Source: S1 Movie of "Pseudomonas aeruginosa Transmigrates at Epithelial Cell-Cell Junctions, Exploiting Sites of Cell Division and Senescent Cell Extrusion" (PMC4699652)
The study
The authors add Pseudomonas aeruginosa to confluent layers of cultured epithelial cells and use live 3D microscopy to study how the bacteria interact with, and may get across, an epithelial barrier, and which bacterial factors matter.

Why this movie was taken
It is part of the basic description, with wild-type bacteria (strain CHA, mCherry, red) on polarized MDCK cells expressing EGFP (green). Each frame is a 3D reconstruction of a confocal stack (about 40 planes, 0.4 µm apart). The same volume is shown twice: upper panel viewed from the top (apical surface), lower panel viewed from the bottom (basal side). White lines are the bounding box. The printed clock runs from 00:00 to 03:30, apparently hours:minutes; 22 frames suggest about 10 min per frame, although the methods state 15 min. Whether clock zero is exactly the moment of infection is not certain. No scale bar is seen in the frames.

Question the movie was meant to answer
Where are the bacteria relative to the cell layer over time, and does their distribution on the apical and basal sides change?

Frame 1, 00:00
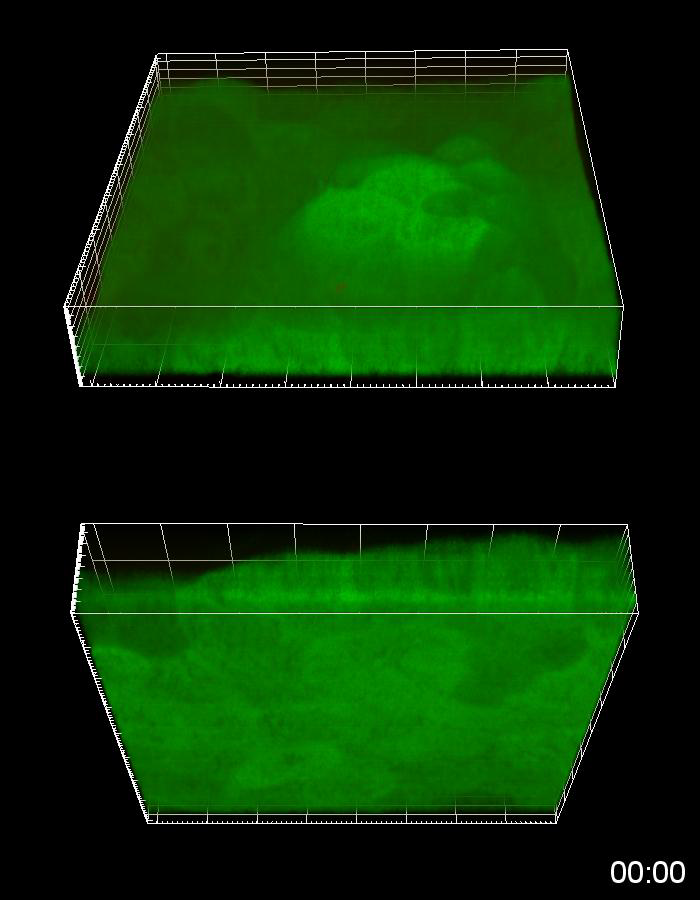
The MDCK cells form a kidney-derived epithelium whose job is to separate two compartments. Known from other work, tight junctions near the apex seal the gaps between neighbours, E-cadherin junctions below hold the cells together, and the basal membrane grips the support through integrins. Cytosolic EGFP fills each living cell, so its loss would report membrane rupture or cell departure. *Pseudomonas aeruginosa* CHA, carrying mCherry, swims with a polar flagellum, attaches with type IV pili, and can inject toxins through a type III secretion system. The experiment asks whether such bacteria stay on the apical side or reach the basal one, and by what route: between cells, through them, or where cells die or leave.

At clock zero the barrier looks intact. From below, the cells make a continuous EGFP-filled sheet, with dimmer patches that probably reflect unequal expression between cells rather than holes. The layer is not flat: its height varies, and a group of rounded cells bulges apically, perhaps cells piled up or being squeezed out, a possible weak spot. Bacteria are barely detectable: the apical side carries only a faint mCherry haze and perhaps one dim speck, and none is evident basally. Few have probably settled yet, though swimming cells could blur out during a stack.

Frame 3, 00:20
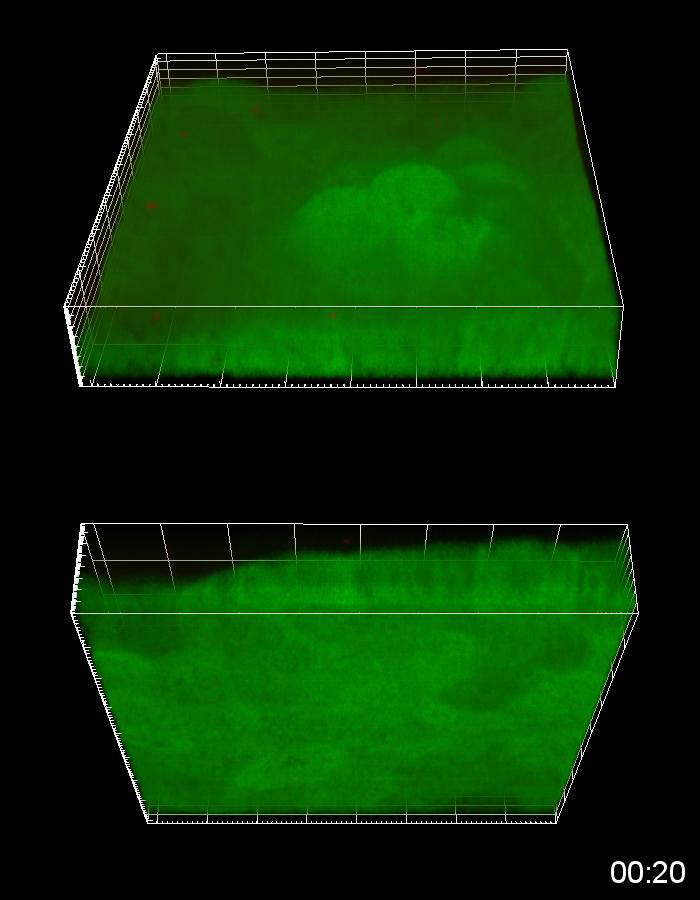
Bacteria are starting to appear on the apical side, but the epithelium still keeps them out. A handful of separate mCherry specks, probably single cells or very small groups, now lie at or just above the apical surface, and one clearly sits in the fluid above the layer. Their positions change between time points, so they are probably swimming or touching down briefly rather than attached. The few specks are scattered mostly over the lower parts of the layer, not gathered on the bulge, so nothing yet marks the bulge as a preferred entry site.

The basal side shows no bacteria, and EGFP remains continuous there, with no sign of cell rupture or loss. The dimmer patches change outline slightly, as expected if living cells adjust their contacts. In the bulge, the dim hollow between rounded cells disappears early and one dome stands out more clearly. The cells are probably shifting against each other, and since bacteria are so sparse, this need not be a response to infection.

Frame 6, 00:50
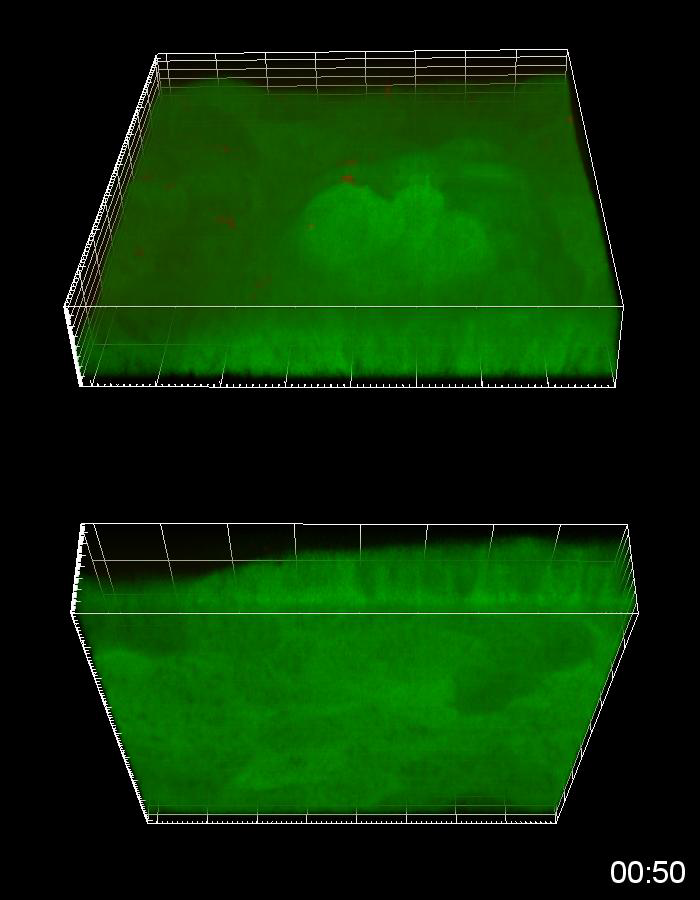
More bacteria are reaching the apical side, but the epithelium still holds them there. The mCherry specks have become somewhat more numerous, and a brighter small group now lies against the rear edge of the bulge. A much fainter speck already marked almost the same place at 00:40, so this could be a first attachment that gains bacteria, or successive cells touching down at one spot. In other epithelia *P. aeruginosa* often attaches where cells are being extruded or junctions are remodelling, but one contact does not establish that here. Most specks still change place between time points, and an elongated mCherry streak seen only at 00:40 is probably a bacterium moving while the stack was collected.

The bulge itself is remodelling: its tall dome narrows to a knob by 00:40, then subsides, leaving a cleft between rounded lobes. Cells there are probably shifting, or one is being squeezed out, though no detached cell is visible. Basally, EGFP stays continuous and no bacteria appear; one dim patch has a sharper outline, which suggests neighbours adjusting rather than a breach.

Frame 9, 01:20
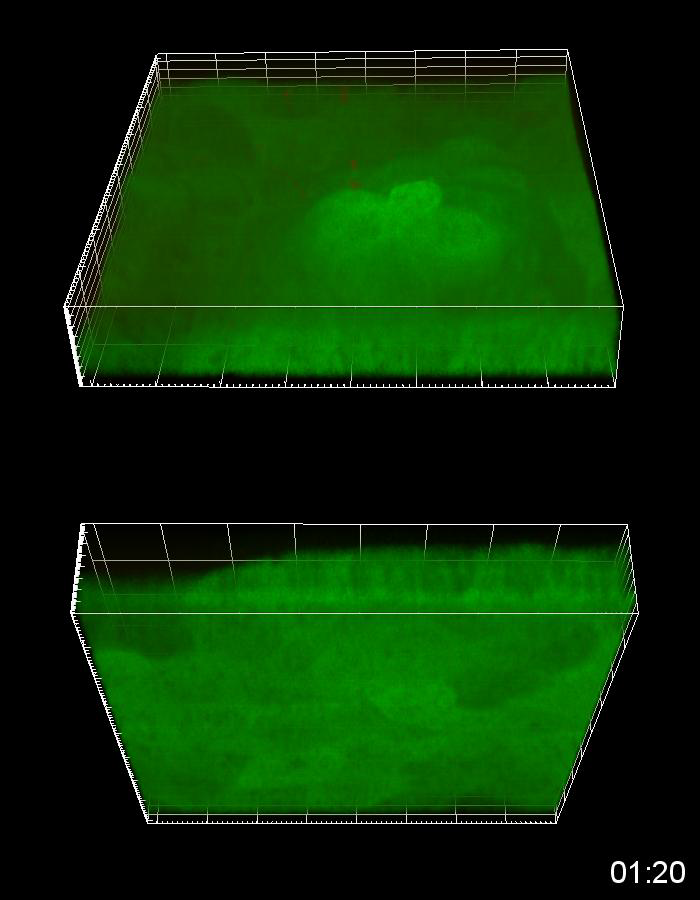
The bulge keeps remodelling, and one cell there may be heading for extrusion. Its knob rises to a point by 01:10, then becomes a bright, rounded cap sharply set off from its neighbours at 01:20. In epithelia generally, neighbours squeeze out a dying or crowded cell by actomyosin contraction, usually resealing beneath it. Here the cap keeps its EGFP and stays on the layer, so neither rupture nor departure is shown.

Bacteria remain apical and mostly mobile: a bright pair in the fluid above the low part of the layer at 01:10 is gone ten minutes later. By contrast, mCherry specks keep turning up at the bulge edge, which strengthens the case for attachment there, though repeated visits would look similar.

Basally, a brighter patch emerges, apparently roughly beneath the bulge, with small ring-like outlines at 01:20. These could be blebs or cells changing shape against the support, but they appear only once. No bacteria accompany them, so there is no sign of crossing.

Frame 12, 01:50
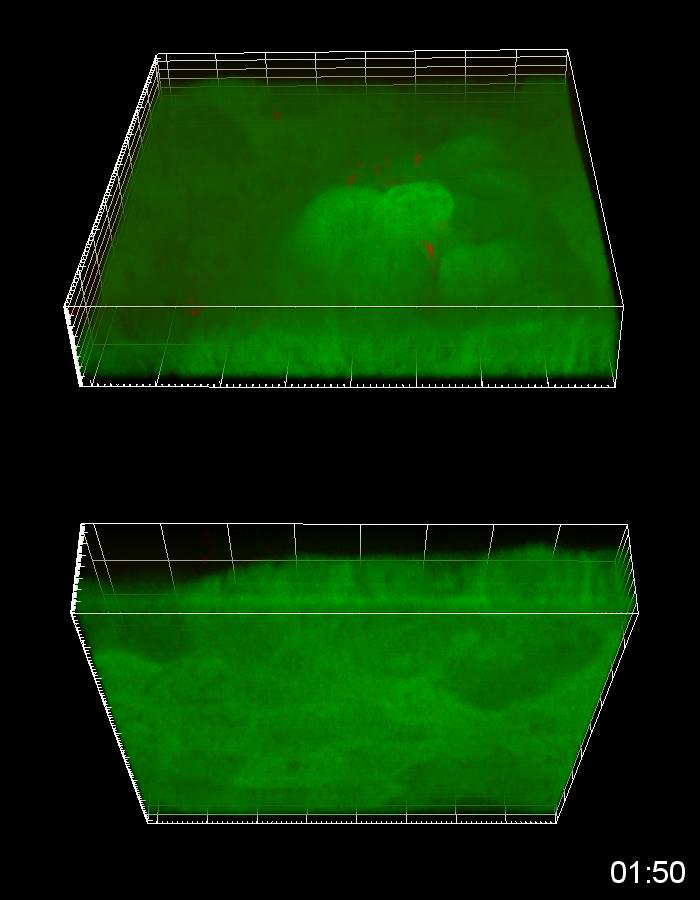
The bulge has rearranged abruptly, and bacteria now occupy a new recess in it. Between 01:30 and 01:40 a cleft opens between the main dome and its side lobe, while the small cap broadens into a large rounded lobe. The cells have probably loosened or shifted their lateral contacts. Because the cap widened and stayed, the case for its imminent extrusion weakens.

An mCherry streak fills the cleft as soon as it is visible and reaches further down by 01:50, as if several bacteria lined the cell flanks, although poor axial resolution also stretches it. Bacteria could have helped open the cleft, for example through injected toxins, or simply lodged in it; the timing cannot separate these. Another group persists behind the dome, now supporting attachment there.

Basally, the brighter patch under the bulge fades by 01:40 as the neighbouring dim area expands, suggesting that one cell's footprint shrank or a dimmer neighbour spread. EGFP remains continuous and no bacteria appear there, so crossing is not shown.

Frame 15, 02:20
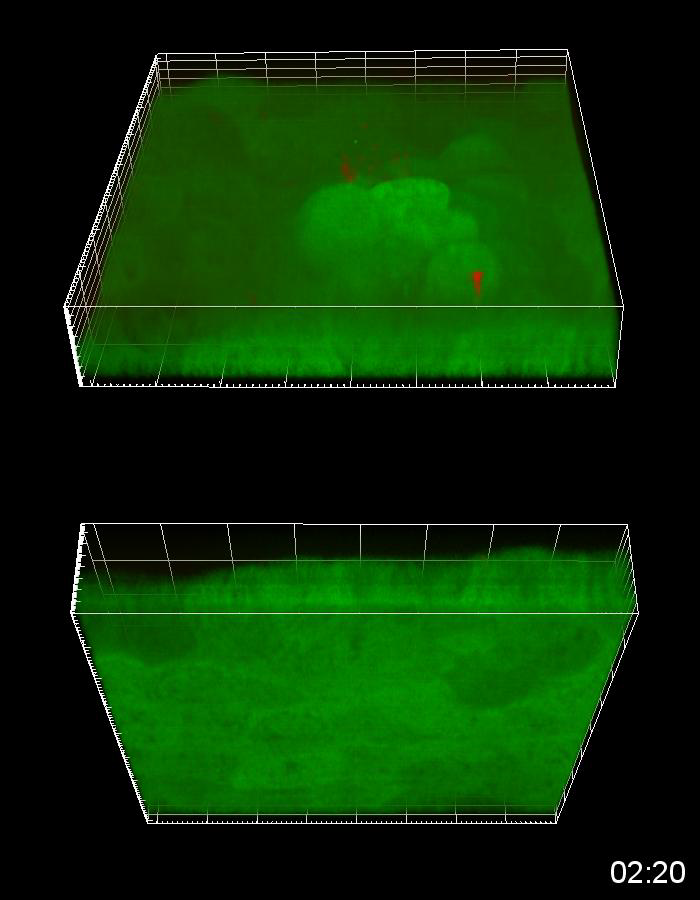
The cleft in the bulge has largely closed again, and the bacteria in it have left or been covered. Its mCherry streak shrinks by 02:00 and is gone at 02:10, as a small lobe swells between the cap and the side lobe, probably cells pushing back into the gap. Bacteria trapped between cells could be masked by overlying EGFP, so their disappearance does not prove they swam away. The earlier cleft was therefore a transient recess, not a lasting breach.

At 02:20 the brightest bacterial group so far appears on the now rounder side lobe. It could be newly landed or relocated from the cleft; growth from one cell in ten minutes is too slow. Its downward taper may be axial stretching, so it does not show penetration. The group behind the dome persists and looks denser, consistent with attachment and recruitment, whereas a cluster on the low region at 02:10 vanishes within ten minutes.

Basally, EGFP remains continuous and bacteria are still absent.

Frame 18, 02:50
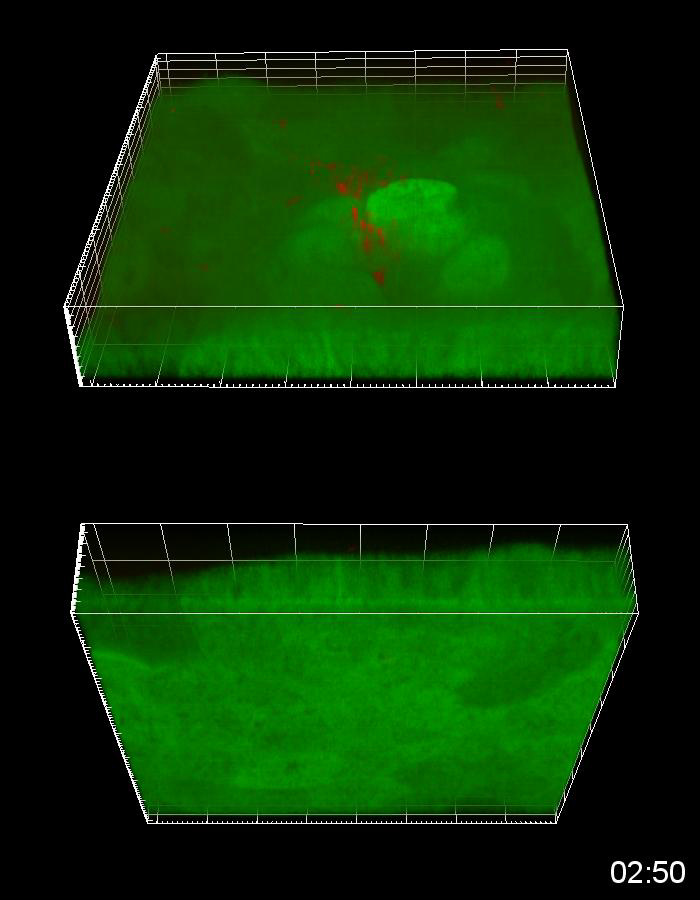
The epithelium's bulge reopens as a bacterial hotspot, and a few bacteria now seem to lie deep between its cells. The group on the side lobe is gone by 02:30, so it was a brief visit. Only faint mCherry marks the old cleft region then, but by 02:40 many streaks fill the space between dome and side lobe beneath the cap. Growth cannot explain this in ten minutes; bacteria probably swam in, or cells that had covered some of them moved apart. The earlier closure therefore left a weak or attractive site.

By 02:50 the main dome has lost height and EGFP brightness, and bacteria line its boundary with the cap, joining the persistent group behind. The dome cell may have flattened, partly detached or begun leaking; type III toxins that dismantle actin could contribute, but this movie does not test that. The cap stays bright, so any damage is local.

The lowest streak in the cleft holds its place from 02:40 to 02:50. At 02:50 a faint, compact mCherry spot first shows through from the basal side, below this cleft. Bacteria have therefore probably worked well down between the cells, though nothing shows them beneath the layer. Basal EGFP remains continuous.

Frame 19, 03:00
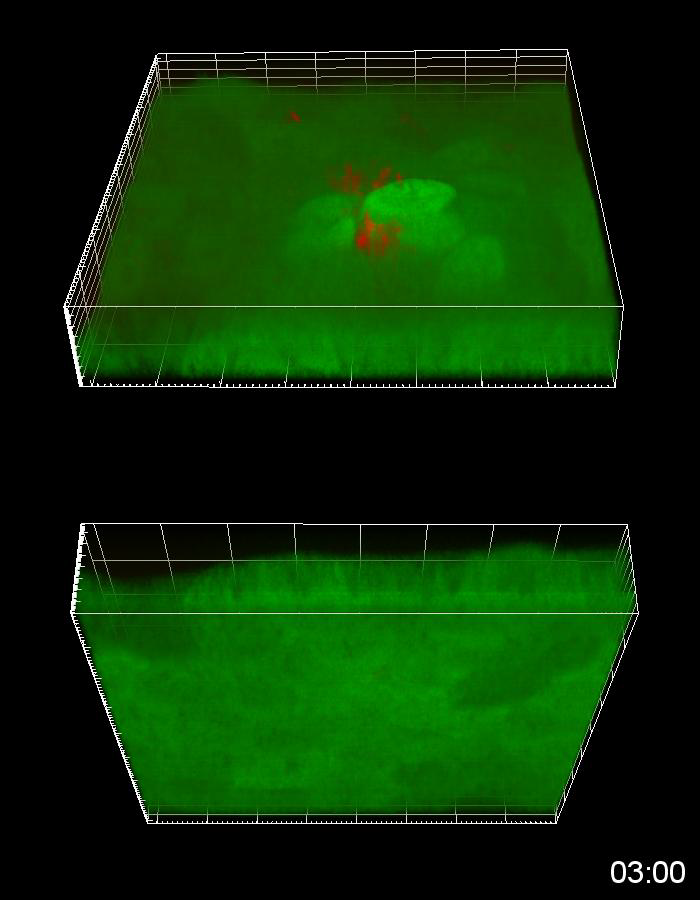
The bacteria are now concentrating at the bulge, while the cells there partly close around them. The continuous mCherry line along the dome-cap boundary has split into two dense groups, one in the front of the cleft and the persistent one behind, as the dome and cap draw closer between them. The front group also broadens against the cap's flank. Scattered specks on the low surface mostly disappear, so retention at the bulge probably reflects adhesion or trapping between cells, with some recruitment.

The dome regains EGFP brightness, especially along its edge facing the bacteria. Lost cytosolic EGFP would not return in ten minutes, so the leakage I suggested at 02:50 now looks unlikely; reshaping fits better.

The lowest streak in the cleft is no longer distinct from above, probably because it moved or the closing cells cover it. From below, a faint mCherry spot is still there, slightly shifted from its place at 02:50. A signal found near the same site twice supports a few bacteria deep between cells. It remains weak and does not spread, and basal EGFP is continuous, so arrival beneath the cells is not yet established.

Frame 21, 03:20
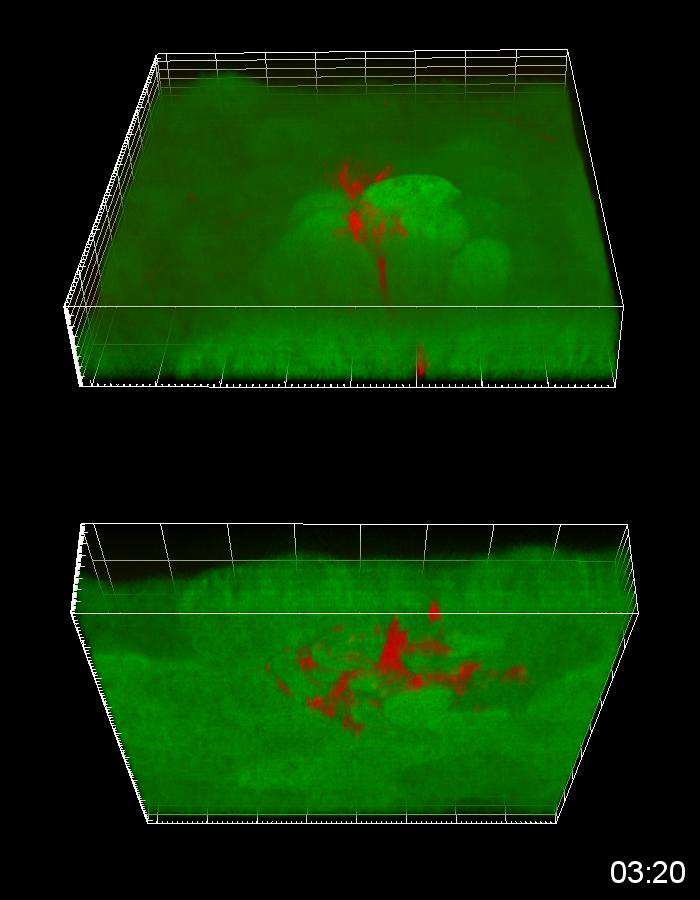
The barrier has now been breached: bacteria cross at the bulge and spread beneath the epithelium. By 03:10, an mCherry column runs down from the cleft, and its foot meets a short basal streak from which a thin arc traces one cell's edge. The streak stands where the faint basal signal first showed at 02:50, so a few leading bacteria probably opened or found the path that many now follow. This order favours passage between cells, although a route through a damaged cell remains possible.

By 03:20, the invaded part of the basal face grows from under 1% to about 9%, and bacteria branch around several cell footprints. A large, bright footprint next to the entry shrinks and rounds up. Bacteria probably swim or twitch along the gaps between cells and support, with more following through the opening; growth could not produce this spread in ten minutes. These cells keep EGFP, suggesting loosened contacts and retraction rather than widespread rupture. In other work, injected ExoS and ExoT depolymerise actin and round cells, and injection works through basolateral membranes [PMC5770805]; this movie does not test them. The apical groups persist. Bacteria already reach one edge of the imaged volume basally, but no second column is visible.

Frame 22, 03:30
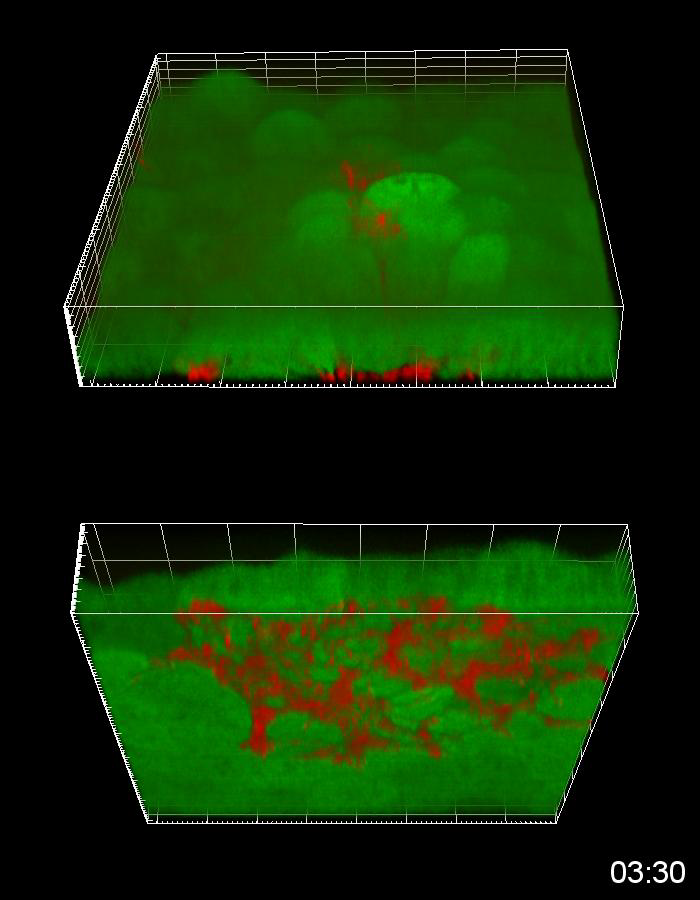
The bacteria are now spreading quickly beneath the epithelium, and the cells above are losing their hold on the support. In ten minutes the branches seen at 03:20 have become an mCherry network covering about a third of the basal face, up from about 9%, far too fast for growth. Bacteria probably keep pouring through the opening and swim or twitch along the gaps, since both flagella and pili are thought to drive basal spread [PMC10062669]. Arrivals from outside the field are possible, because the network meets the edges of the imaged volume.

The network surrounds shrunken, rounded footprints that keep EGFP, so these cells are retracting rather than bursting. Injected ExoS and ExoT would fit, but are untested here. The far part of the basal sheet and a smooth-edged area at one side remain free of bacteria.

Apically, both groups at the bulge have lost about a third of their mCherry and the column most of it, consistent with bacteria moving down, though covering by cells could contribute. Domes rise elsewhere, at least one of them apparently beyond the invaded area, so contraction or lost adhesion may extend past the bacterial front.

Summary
The MDCK layer separates apical fluid from a basal compartment through cell-cell junctions and adhesion to the support. Until about 02:40 it shows *P. aeruginosa* only apically. Sparse, mostly mobile bacteria appear from 00:20, and a small group contacts a remodelling apical bulge at 00:40–00:50. Bacteria fill a cleft there at 01:40–01:50, disappear from view as it closes by 02:10, and return at 02:40. At 02:50 and 03:00 a faint signal shows through from below, so a few bacteria are probably deep between cells while dense groups gather at the bulge.

At 03:10 a column runs down the same path and meets the first clear basal bacteria. They branch around cell footprints by 03:20, over about 9% of the basal face, and form a network over about a third of it by 03:30. This is too fast for growth, so motility and continued entry are likely. Basal footprints round up but keep EGFP, which suggests lost adhesion rather than general lysis. Domes also rise apically. Injected ExoS and ExoT could weaken actin and adhesion, but the movie does not test them.

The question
The movie clearly answers where the bacteria are: apical and scattered at first, then concentrated at the bulge, then also basal. The apical-only state is shown at 00:50 and 02:20, and focal accumulation at 03:00. The basal-side signal at 02:50–03:00 is weak but real, and its depth is uncertain; basal bacteria are clear at 03:10 and widespread at 03:30, while some remain apically.

The route is only partly answered. The column at 03:10 ends where the basal streak begins, which supports local passage at the bulge, probably between cells. Axial stretching and missing junction markers leave a damaged-cell route possible. Entry outside the field is not excluded. One field with wild-type bacteria cannot identify the bacterial factors needed.

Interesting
1. The bulge may be a weak site before crossing, because bacteria return to it after its cleft closes, and a faint deep signal precedes the column by 20 minutes. In other work, one bacterium enters where E-cadherin is briefly lost during cell division or extrusion, and others follow [PMC5770805]. Confidence is moderate for preference and low for cause. Junction markers and division or death reporters, compared across many bulges, would show whether extrusion, division or crowding attracts bacteria.

2. Far more mCherry appears basally by 03:30 than was visible apically at 03:00. Swimming bacteria missed by slow stacks, or bacteria from outside the field, may supply this burst. Confidence is high for rapid spread and low for source. Faster, wider imaging and flagellum or pilus mutants would separate supply from spreading mode.

3. A smooth-edged basal region excludes bacteria at 03:30, while domes rise apically, at least one apparently beyond the front. Adhesion may locally resist invasion, and contraction may spread ahead of it. Confidence is low, since this appears mainly at the end. Longer imaging with integrin, actin and calcium reporters, plus ExoS/ExoT mutants, would test both.

